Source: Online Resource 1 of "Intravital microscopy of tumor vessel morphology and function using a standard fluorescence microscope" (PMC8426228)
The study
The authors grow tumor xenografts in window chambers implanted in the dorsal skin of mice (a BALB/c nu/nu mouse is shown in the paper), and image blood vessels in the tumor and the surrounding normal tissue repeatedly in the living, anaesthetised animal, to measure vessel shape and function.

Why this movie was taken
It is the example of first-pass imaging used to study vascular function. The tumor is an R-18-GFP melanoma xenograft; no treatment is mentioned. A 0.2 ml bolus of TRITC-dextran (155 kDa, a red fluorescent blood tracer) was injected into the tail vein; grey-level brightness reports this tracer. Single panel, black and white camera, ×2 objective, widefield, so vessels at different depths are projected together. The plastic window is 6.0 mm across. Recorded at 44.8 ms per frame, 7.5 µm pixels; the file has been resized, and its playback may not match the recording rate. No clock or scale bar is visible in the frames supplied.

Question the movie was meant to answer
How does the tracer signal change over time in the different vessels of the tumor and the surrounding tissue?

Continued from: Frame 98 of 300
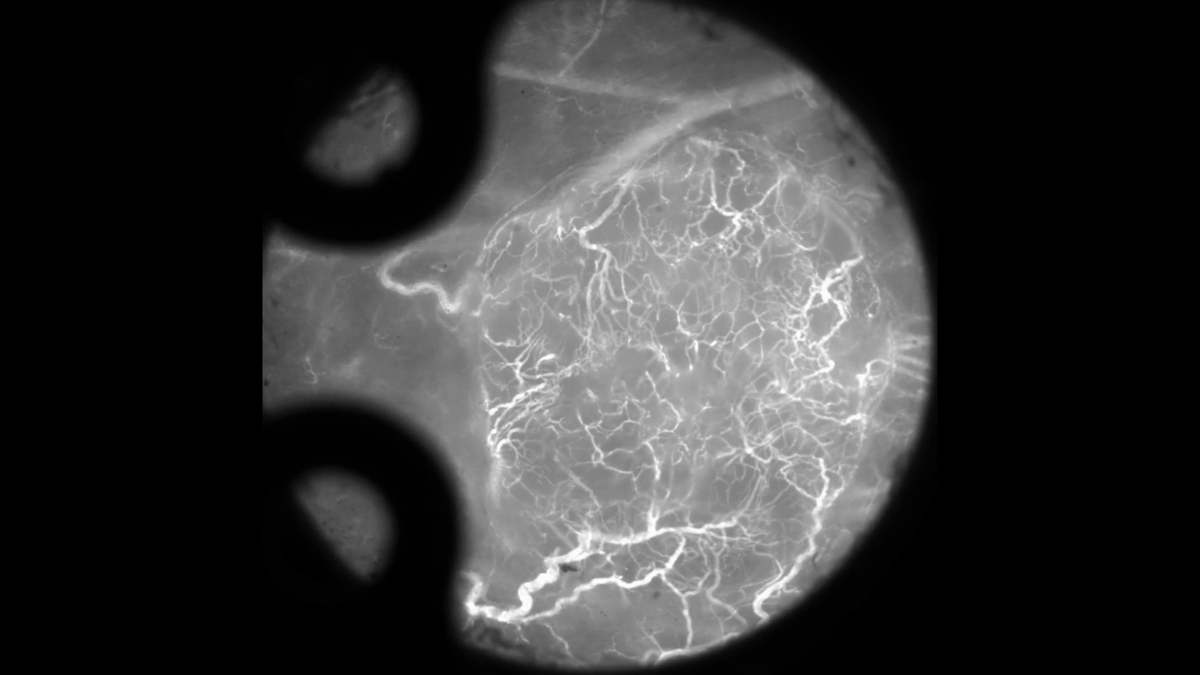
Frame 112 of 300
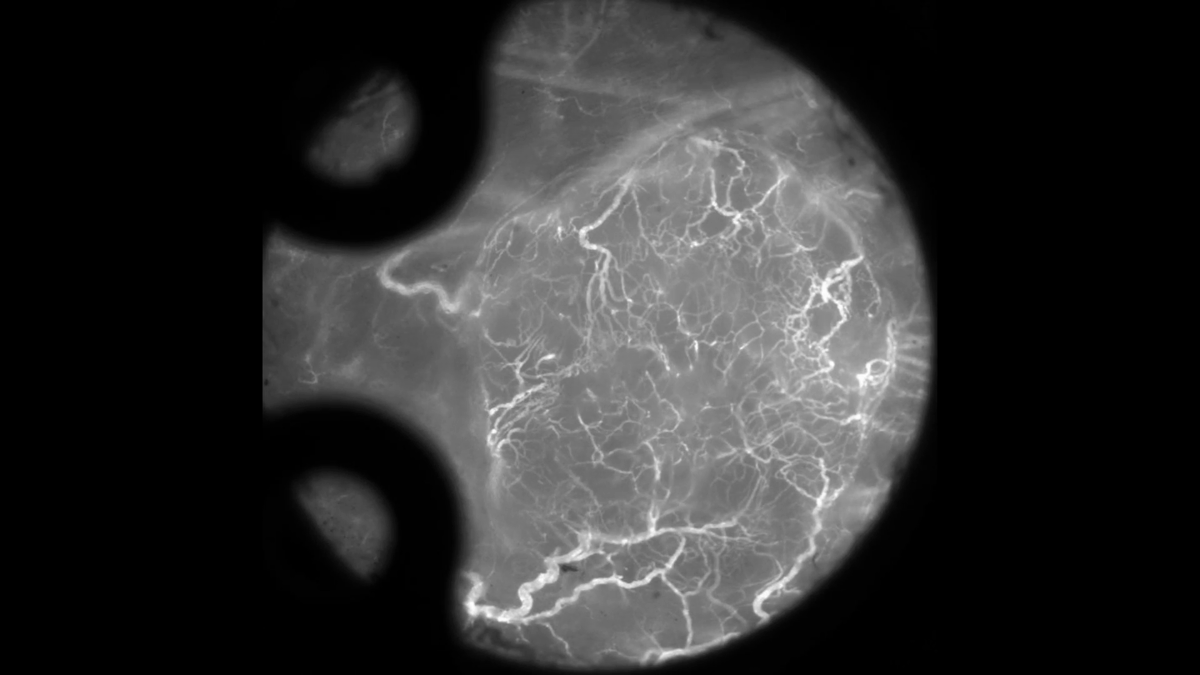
The first pass is now in its washout phase: tracer-poor plasma is clearing the supply side and the microvessels while late veins are still filling. Over about 0.6 s at the recorded rate, the fork and its side twig dimmed until they barely stand out. The fine central mesh and its haze also faded together, supporting passing tracer rather than progressive leakage as the main source of that haze.

Drainage remains staggered. The early venule beside the bent arteriole is now dimming slightly, whereas the trunk near the fork's blurred limb and the wavy vessel between the posts stay bright. On the margin away from the posts, a small loop filled and tracer then spread along an adjoining rim vessel, probably a late collecting venule.

Fine vessels have newly appeared in the tissue around the fork, along with soft bands beside its limbs. These bands could be paired veins receiving tracer as the artery empties, suggesting that the surrounding skin has slower routes than parts of the network.

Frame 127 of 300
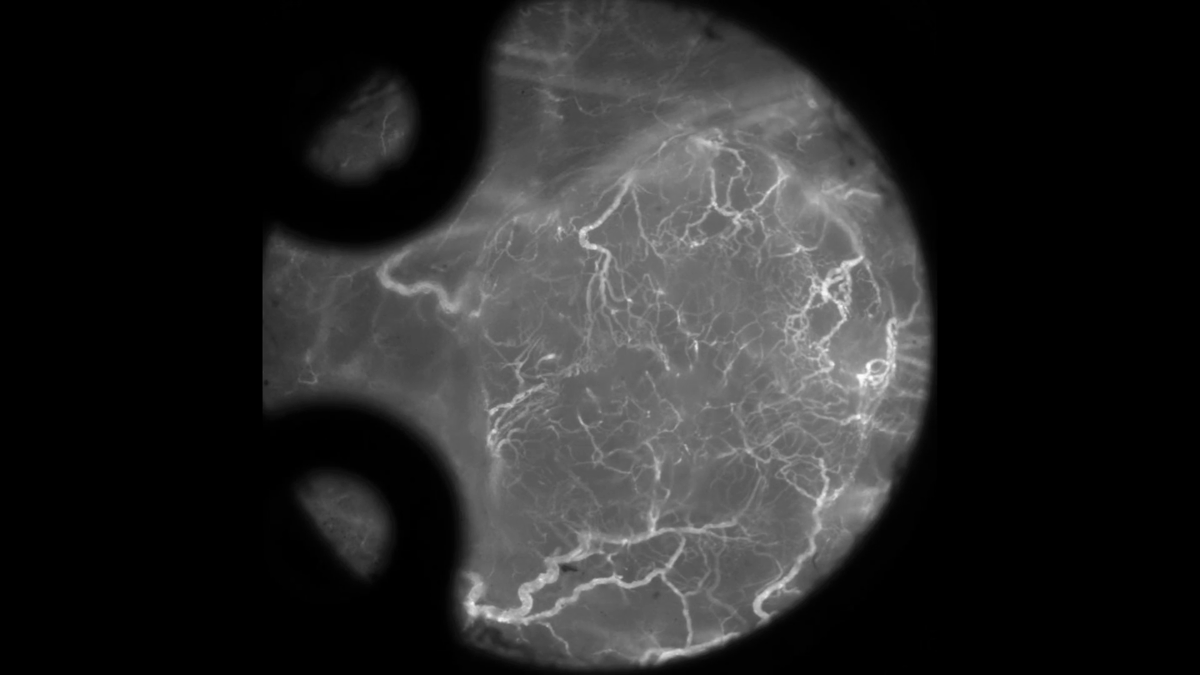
The network is still washing out, while the slowest drainage routes are only now receiving tracer. Over about 0.7 s at the recorded rate, the central mesh and its haze dimmed gradually together. The early venule beside the bent arteriole also faded along its branches, so its own peak has passed. The wavy vessel between the posts has begun to dim as well, while the trunk near the fork's blurred limb has levelled off.

The rim vessel beside the small loop did the opposite: it brightened, and tracer advanced from it into a thin continuation reaching the window's edge. The loop, the rim vessel and its continuation rose one after another, at roughly 0.6 mm/s. This outward filling shows blood leaving the network toward surrounding tissue, which strengthens the collecting-venule reading.

In the skin around the fork, soft bands and fine vessels became clearer as the tumor side dimmed, again fitting slower transit there. The lower-middle patch holds only the few thin vessels that filled earlier and gained no others in this interval, so it is either sparsely perfused or includes vessels with much slower flow.

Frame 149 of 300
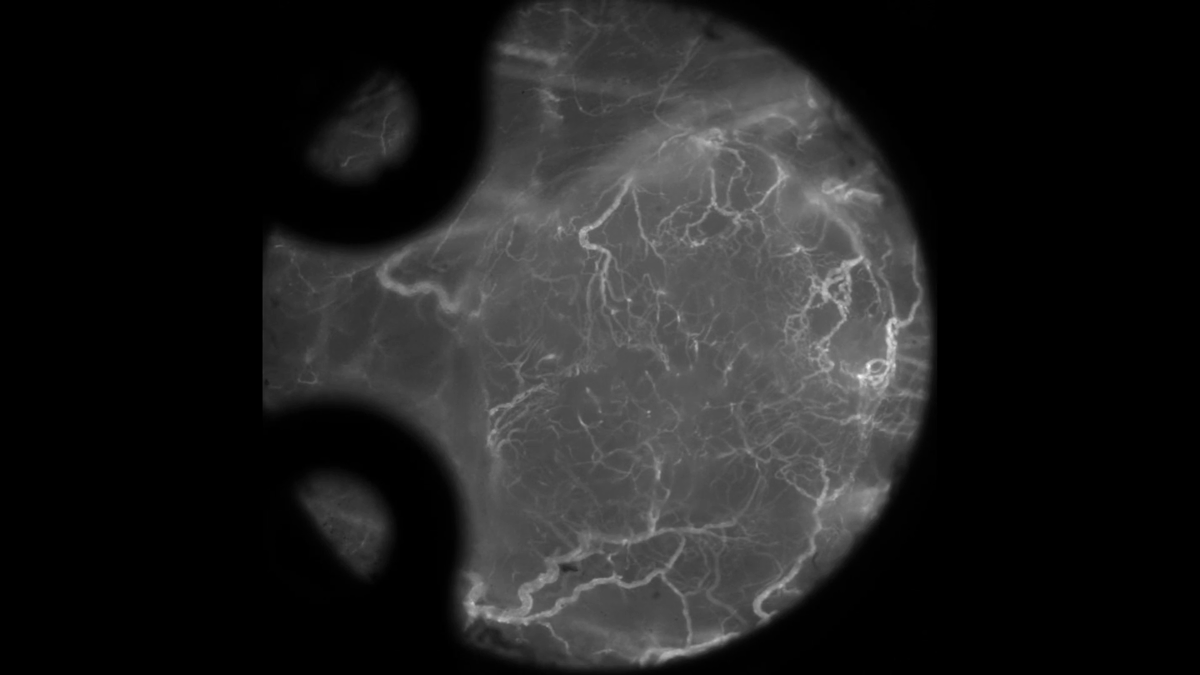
The network is now draining what remains of the bolus while blood is still arriving in the slowest vessels outside it. Over about 1.0 s at the recorded rate, the fine mesh and haze faded together, as did the early venule beside the bent arteriole and both its courses. The trunk near the fork's blurred limb has also begun to dim, so its peak has passed too, and the wavy vessel between the posts dimmed further.

In contrast, tracer moved farther along the rim vessel's continuation at the window's edge, and a neighbouring parallel channel became clearer. In the skin around the fork, a soft band brightened and long, thin vessels filled, one running down toward the blurred course. These are probably venules or small veins served by slow skin routes. Recirculated tracer could contribute, but the fork shows no second rise, so late first-pass arrival is likelier.

A few short segments in the central mesh stay bright as their neighbours clear, perhaps because flow there is sluggish.

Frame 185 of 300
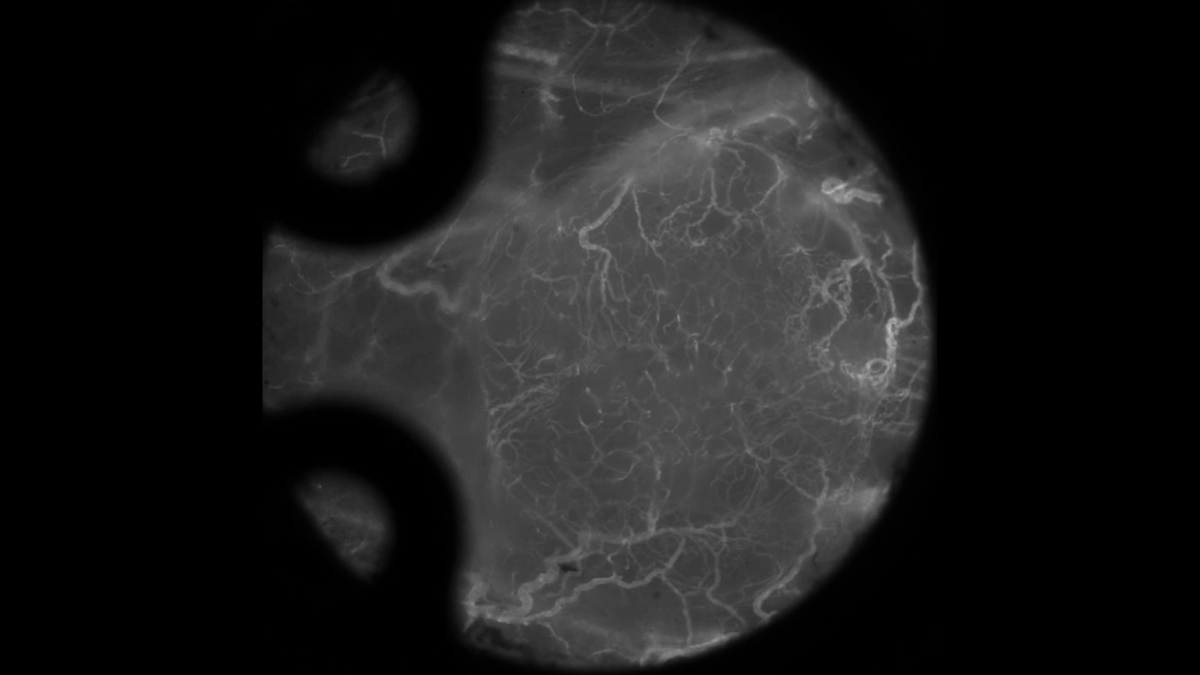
The first pass is tailing off: the network keeps clearing, and tracer is becoming more even across the vessels as slow outlying routes catch up. Over about 1.6 s at the recorded rate, the early venule and its branches, the trunk near the fork's blurred limb and the convoluted venules inside the far margin all faded gradually. The small loop has now begun to dim too, while its rim continuation to the window's edge stays bright, as expected of a downstream outlet.

Outside the network, a coiled vessel near the same edge brightened steadily, and long, thin skin vessels around the fork became clearer. A soft band running beside the fork filled from the window's edge inward, so it probably carries blood in from skin beyond the window. Inside the network, one thin curved vessel in the lower-middle patch is brightening from one end while vessels around it clear, which shows delayed, slow flow there.

The fine mesh dims without emptying. Dextran this large stays in plasma, so recirculated, diluted tracer probably now contributes, although no distinct second arterial rise separates it from the bolus tail.

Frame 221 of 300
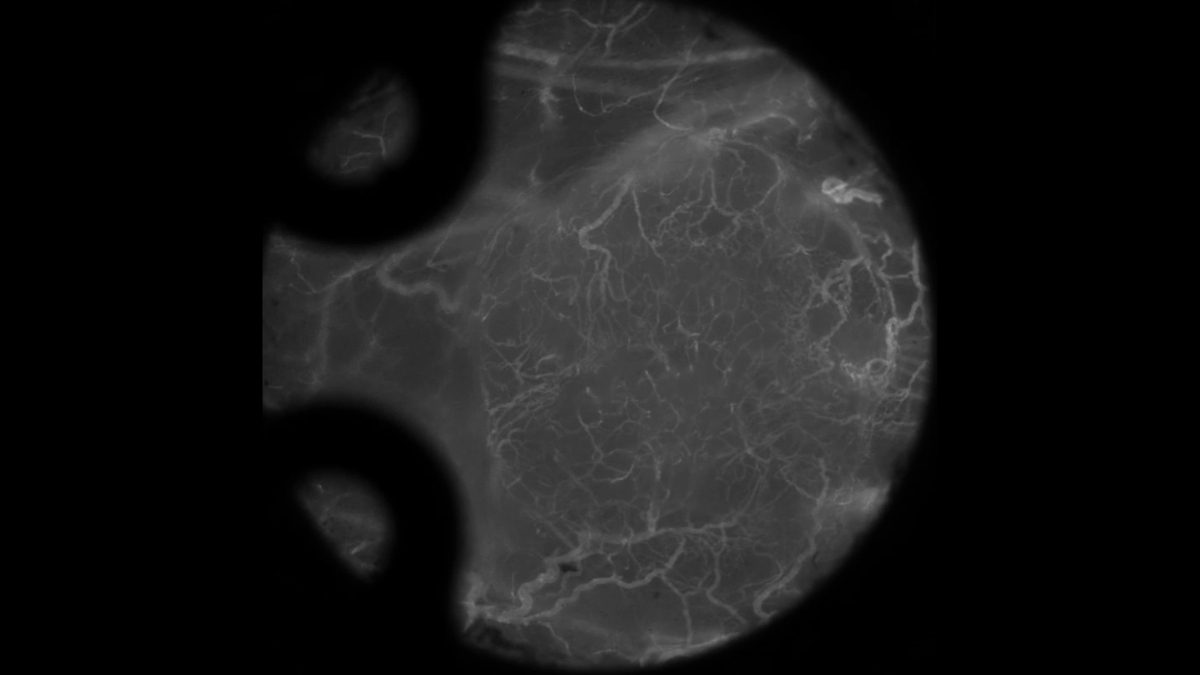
Blood is now equalising tracer across the tissue: the network's venules are clearing while slow vessels in the surrounding skin are still receiving it. Over about 1.6 s at the recorded rate, the small loop and its adjoining rim vessel faded clearly, while the continuation at the window's edge dimmed less. This upstream-to-downstream order supports drainage outward from the network. A short cross-link between that continuation and its parallel channel became more distinct, so some late blood probably passes between the two outlets.

In the lower-middle patch, tracer crept along the thin curved vessel while its starting end dimmed, so a late remnant of the bolus is moving through it at only about 0.1 to 0.2 mm/s. This patch is therefore perfused in part, but very slowly.

Between the posts, the wavy vessel kept fading, but a wider, softer vessel running beyond it filled gradually along with a side branch. In the skin around the fork, tracer advanced farther inward along the soft band, at roughly 0.5 mm/s, and a branched vessel near the window's edge brightened. These are probably veins on slow skin routes, though recirculated tracer may now contribute. The coiled edge vessel remains bright without clear washout, and the central mesh changed little.

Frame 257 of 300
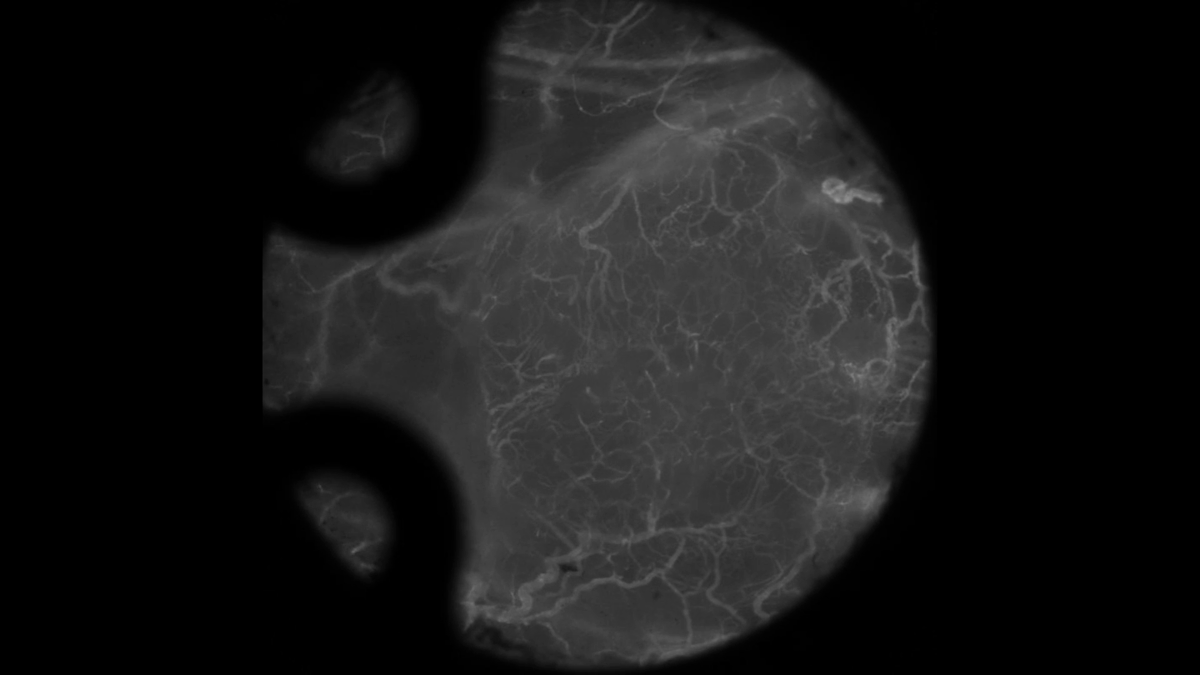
The circulation is now close to an even tracer level: the bolus tail is leaving the network's outlets, while a few slow skin routes still gain tracer. Over about 1.6 s at the recorded rate, the small loop and its rim vessel kept fading, and the coiled vessel at the window's edge has begun to dim slightly, so it too is past its peak. The outlets beside the rim vessel stayed clear, and the fine branches joining them became a little more distinct, as expected of the slowest downstream paths. In the lower-middle patch, the slow remnant reached the far end of the thin curved vessel as the part behind it dimmed.

In the skin, the branched vessel beyond the fork sharpened, and a soft vessel crossing one of the fork's limbs can now be traced beyond it. Most of the dark bands across the fork, however, have not filled with tracer even now, so they are probably light-absorbing tissue over the artery, or vessels that carry almost no plasma tracer, rather than veins that were merely waiting for the bolus.

The central mesh and the early venule changed little, and the haze did not build up. Diluted, recirculating plasma tracer probably sustains them, with no visible sign of substantial leakage on this timescale.

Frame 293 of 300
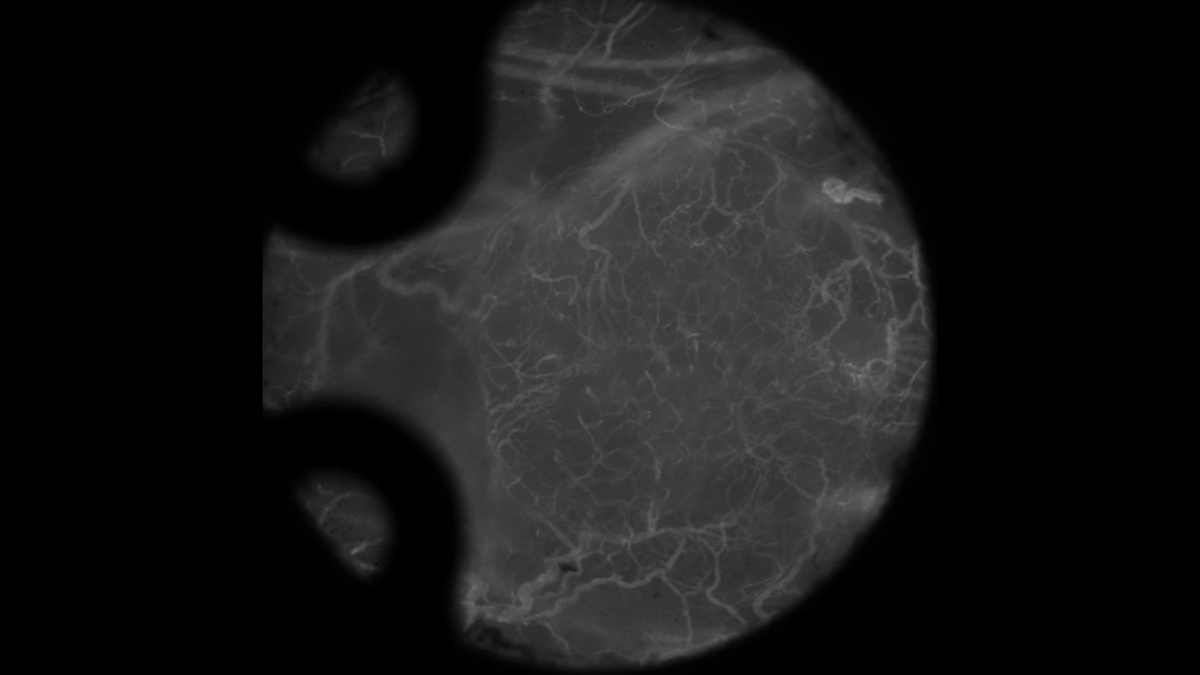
A second, much weaker wave of tracer is now entering the arteries, while the last first-pass differences fade. Over about 1.6 s at the recorded rate, the fork, its side twig, the thick bent arteriole and the tapering tree all brightened by roughly 5 to 10%, whereas the coiled edge vessel, the rim outlets and the soft band beside the fork dimmed by a similar fraction. Opposite changes in arteries and late veins rule out a simple change in illumination. They fit diluted tracer returning through the heart and reaching the supply side again, about 11 to 12 s after the first arteries filled, though mixing is now too advanced to give a sharp peak.

The central mesh, the early venule and its branches changed by only a few per cent, as expected when the tail of the first pass and the returning tracer nearly balance. The soft vessel crossing one of the fork's limbs became a little clearer, perhaps also fed by this return.

The coiled vessel still outshines its neighbours, perhaps because its flow is sluggish or its overlapping coils hold more plasma in projection. Haze rose only a few per cent, together with the arteries, so substantial leakage is still not evident.

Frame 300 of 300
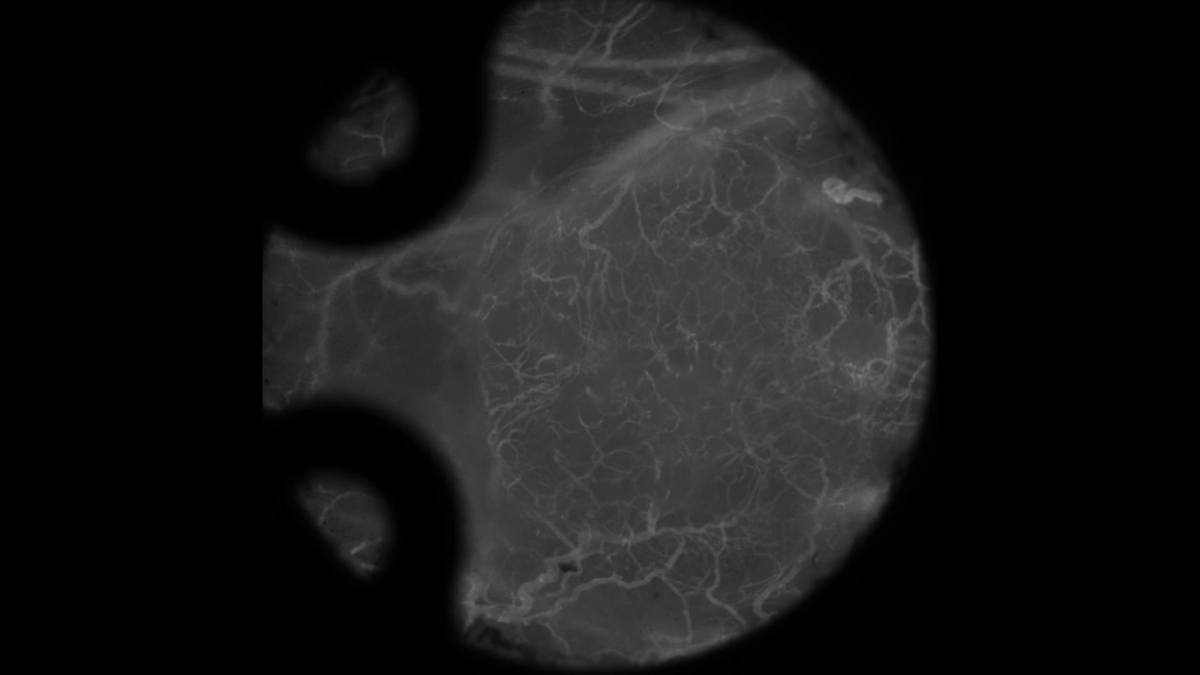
The circulation shows no new event over this last interval, about 0.3 s at the recorded rate: the fork and the central mesh gained only 1 to 2%, a smooth continuation of the weak returning wave, while the coiled edge vessel, the rim outlets and the skin veins held nearly steady. During arrival, a similar interval was enough to fill whole arteriolar branches. Blood is presumably still flowing just as fast, but the plasma entering and leaving each vessel now carries nearly the same tracer concentration, so its movement no longer shows.

The remaining brightness differences therefore probably reflect vessel width, depth and overlap more than arrival time, although sluggish flow could still contribute in the coiled vessel. Fine vessels stay distinct from the haze, consistent with the dextran remaining mostly in plasma, but this recording is too short to exclude slow leakage. The lower-middle patch holds some thin, perfused vessels, at least one of which filled very slowly, so slow flow as well as low vessel density probably explains why it stayed dark at first.

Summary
Host arteries supply a dense, probably tumor, network from several sides and depths; venules return its blood largely at its rim, as in other R-18-GFP tumors (PMC3386940). Times are from the first detectable tracer in the forked artery (frame 14), at the recorded rate. By about 1.1 s (frame 39), bulk flow had carried tracer into separate arteriolar trees, which then filled progressively finer vessels. Arterial tracer peaked at about 1.5 to 1.7 s (frames 48–52) and was falling by 2.2 s (frame 62), when the first convincing venule appeared. The fine mesh peaked about 1.1 s after the artery (frame 77). By 3.8 s (frame 98), converging venules were bright while arteries faded. From about 4 to 8 s, the mesh and early venule cleared while rim outlets, a coiled edge vessel and surrounding skin vessels filled late. After about 11 s (frames 257–300), arteries brightened again by 5 to 10% while late veins dimmed, probably recirculated tracer. Haze rose and fell with the bolus, so substantial leakage was not evident, although slow leakage cannot be excluded.

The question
Tracer rises and fades first in feeding arteries (rising from frame 14, peaking near 50), spreads next through arterioles and the fine mesh (frames 25–77), and then peaks at different times in draining venules (about frames 85–165). Rim outlets, the coiled vessel and probable skin veins rise later and change slowly (frames 112–293), before signals nearly level off. The movie answers the order of filling clearly, but the tumor–skin comparison only partly. GFP is absent, so the tumor margin is inferred; depths overlap; and the fork's thick limb, some arterioles and the early venule reach the display's maximum, although the fork's trunk and thinner limb do not. A soft skin vein filled from the window's edge inward, so late skin veins may drain routes beyond the window, and their delay does not prove slower local flow.

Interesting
1. One venule beside a feeding arteriole filled well before other outlets (frames 55–98). Blood may take a short, fast route or shunt there, reducing exchange elsewhere. Early filling is clear; a shunt is uncertain. Tracking labelled red cells at high magnification and reconstructing the vessels in depth would test it.

2. A patch within the network filled late. It was almost empty at frame 49, gained a few thin vessels by frame 98, and a curved vessel inside it carried tracer along at only about 0.1 to 0.2 mm/s (frames 149–257). Delay and slow flow therefore explain part of its emptiness, although it may also hold few vessels. It could be hypoxic; confidence in slow flow is good, in hypoxia low. Two-photon imaging with red-cell velocities, then pimonidazole, CD31 and perfused-lectin staining of the same site, would test it.

3. A coiled vessel at the window's edge filled late (from about frame 112) and remained brighter than its neighbours to the end. It may have sluggish flow, or its stacked coils may simply hold more plasma in projection. Its persistence is clear; the cause is not. Red-cell velocity, three-dimensional volume and a second bolus would distinguish these, and repeated imaging would show whether it is remodelling.

